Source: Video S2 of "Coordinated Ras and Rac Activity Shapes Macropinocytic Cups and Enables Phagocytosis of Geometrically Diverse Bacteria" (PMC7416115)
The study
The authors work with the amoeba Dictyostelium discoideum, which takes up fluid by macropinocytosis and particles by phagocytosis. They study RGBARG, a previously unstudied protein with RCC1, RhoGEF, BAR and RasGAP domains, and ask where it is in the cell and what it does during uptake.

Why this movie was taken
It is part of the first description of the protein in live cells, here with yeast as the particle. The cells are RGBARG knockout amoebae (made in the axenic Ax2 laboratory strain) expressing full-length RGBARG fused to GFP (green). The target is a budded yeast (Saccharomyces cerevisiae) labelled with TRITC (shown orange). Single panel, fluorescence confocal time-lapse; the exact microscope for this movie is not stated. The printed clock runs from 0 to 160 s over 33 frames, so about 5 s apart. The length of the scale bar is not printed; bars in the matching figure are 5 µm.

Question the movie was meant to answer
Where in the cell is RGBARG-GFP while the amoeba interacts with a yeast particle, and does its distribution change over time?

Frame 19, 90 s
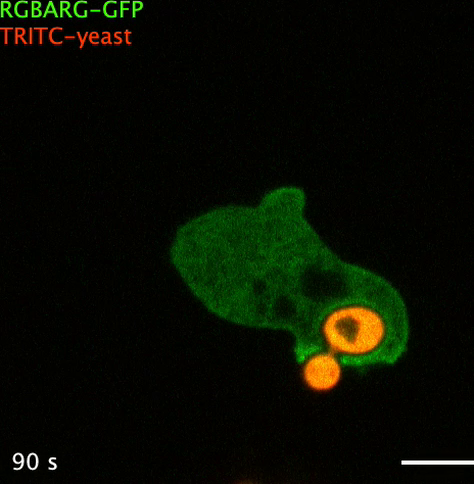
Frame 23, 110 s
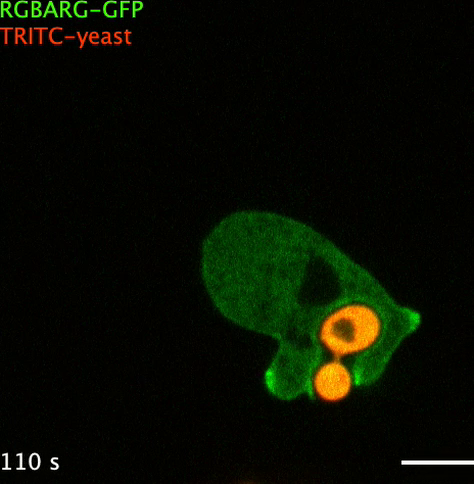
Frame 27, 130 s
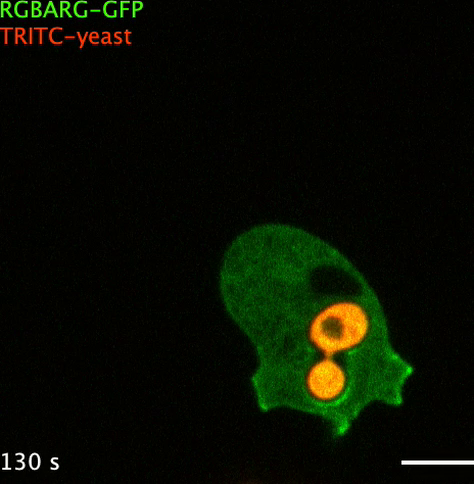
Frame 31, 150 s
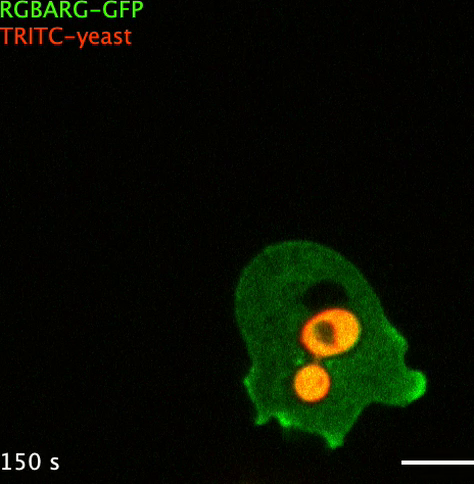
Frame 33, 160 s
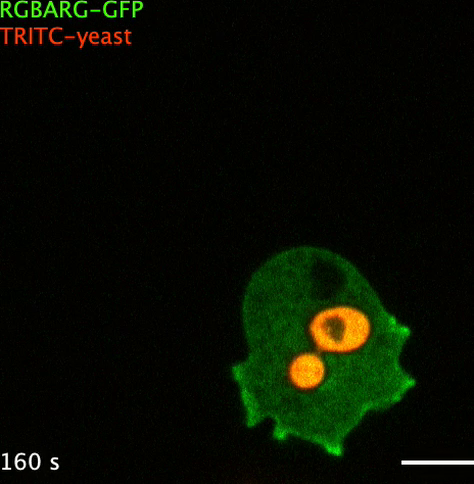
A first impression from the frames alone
RGBARG leaves the old cup interior as the lips meet, while the last-formed membrane keeps it longer. Seen: the line of RGBARG-GFP around the mother lobe is clear at 120 s, weaker at 125 s when the lips meet, and gone by 130 s. Over the same seconds an arc at the bud's far pole brightens and lasts to about 140 s. Release is therefore ordered in space, not simultaneous, within one phagosome. Inference: a closure-linked lipid or Ras change may empty the old wall first, while former rim membrane is held by a separate binding mode such as curvature or residual actin. A membrane-age timer would give the same order without any closure signal.

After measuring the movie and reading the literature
Cup protein leaves phagosome base before closing tip
In the one amoeba filmed swallowing a budded yeast, the protein RGBARG faded from the membrane around the first-swallowed lobe about three to four frames before it faded from the last-formed tip, but the one fluid-filled cup that could be checked did not show this order.

In 1 of 1 yeast uptakes filmed with RGBARG-GFP, the protein left the first-engulfed lobe before the closing pole. In the only other closure I could test, a macropinosome in Video S1, the order was absent: its closing side faded faster than its base. The claim is therefore limited to this one event.

The amoeba covers the mother cell, passes the neck and closes beyond the bud. Around the mother's outer half RGBARG-GFP was 1.60 times cytosol at 120 s, 1.32 at 125 s and 1.01 at 130 s. At the bud's far pole it rose from 1.28 to 2.35 between 120 and 135 s, then fell to 1.75 and 1.03 by 145 s. Line contrast gave the same order for the mother's middle and the pole. Cytosol was steady and red in the arc low. At 125 s the arc merges with the plasma membrane; from 130 s they separate. A bright patch beside the bud at 145 s may be the scission site or a neighbouring macropinosome.

Some measurements weaken the picture. Parts of the mother near the neck stay labelled to 135 s or later, only one bud side is strong, and the mean lag falls from 13-15 s to 8 s with a stricter threshold. Green within the yeast mask rises during uptake, so out-of-plane signal cannot be dismissed. The printed figure's clock runs twice as fast as the movie's, so durations are uncertain by a factor of two; the order is not.

Cause is untested. One side of the mother fades before lip contact and the pole stays bright afterwards, which speaks against one closure switch. A fixed age clock predicts slope 1; I found 0.34-0.50 from non-independent bins. Isolated BAR domain is not curvature-enriched. The simplest inference is that the RGBARG-rich rim converges on the pole, and stays or keeps recruiting there, while the old wall empties. Actin, active Ras and sealing were not imaged. S9 lacks RGBARG and is saturated.

The paper states rim enrichment, weak interior and rapid delocalisation; Fig 1D ends at lip contact, and the passages of text and supplement I read do not give the order. Clarke 2010, with the same kind of particle, saw actin strong at bud or neck while active Ras was low or fading. What remains new is one example of ordered RGBARG loss: a modest extension of known rim behaviour, not a mechanism.

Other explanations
1. Membrane-age timer (about 15%): order fits, but loss against coverage time has slope 0.34-0.50 (SE 0.07-0.12), not 1. Weak test: one event, dependent neighbouring bins, thresholds only 0.7-1.4 SD above the post-loss mean, and 1-7 of 20 bins without a loss time depending on threshold.
2. One closure signal emptying the old wall (about 10%): the main drop at 120-130 s fits; but one side fades before lip contact and the pole stays bright afterwards. The moment of sealing is not measured.
3. Curvature holding (about 5%): the paper found isolated BAR-GFP not enriched at curved areas; full-length protein not excluded.
4. Optical or geometric effect, such as an oblique rim, tilt or a neighbouring macropinosome (about 15%): single plane; the frame-30 patch could be this, as similar patches occur at frame 15. The arc follows the bud for three frames, harder to explain so.
PIP3 hint, weak: in the RGBARG-null S9 cell PIP3 stays on all sides after closure and fades over about 40 s. At 160 s sectors were 158, 168, 141, 131, 124, 143, so the right and lower sides were slightly higher than the base; different genotype, saturated earlier.

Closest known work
PMC7416115 (source, opened): same protein, same event; rim bias and rapid release, not the order in passages read.
PMC3022777 (Clarke 2010, opened), the nearest other paper: Dictyostelium with budded yeast; actin leads at the rim, is disassembled and coronin disperses on closure; actin increases strongly at bud or neck while active-Ras label is low or fading (Fig 5b, d); PI(3)P appears only after closure. Differs: no RGBARG and no lobe-by-lobe release order in the passages read. Left as new: one RGBARG event in which the first lobe empties before the closing pole.
PMC10806400 (IqgC, excerpts): another RasGAP that stays on macropinosomes after closure and then decreases; RasG leaves phagosomes soon after closure. No within-vesicle order in the excerpts.
PMC7614961 (excerpts): sealed macropinosomes retain then lose F-actin and PIP3; Scar/WAVE at the closing lip. Not RGBARG, not particles.
PMC2851664, PMC4374526: search hits, not opened.

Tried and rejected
Bleaching, gross focus loss and red bleed-through: not supported as causes. Plasma membrane counted as phagosome: a real problem at 125 s only. Shared decay from different starting levels: does not fit unless the pole is still recruiting. Pure age timer: slope below 1, weak test. Repeat in S1: came out against; the method did detect the closure-side signal, but lumen outlines were poor at 95, 125 and 135 s. S9 PIP3 profile: saturated before fading. My earlier statements that the bud's side walls as a whole held their line until 145 s, and that absolute seconds are secure, are withdrawn.

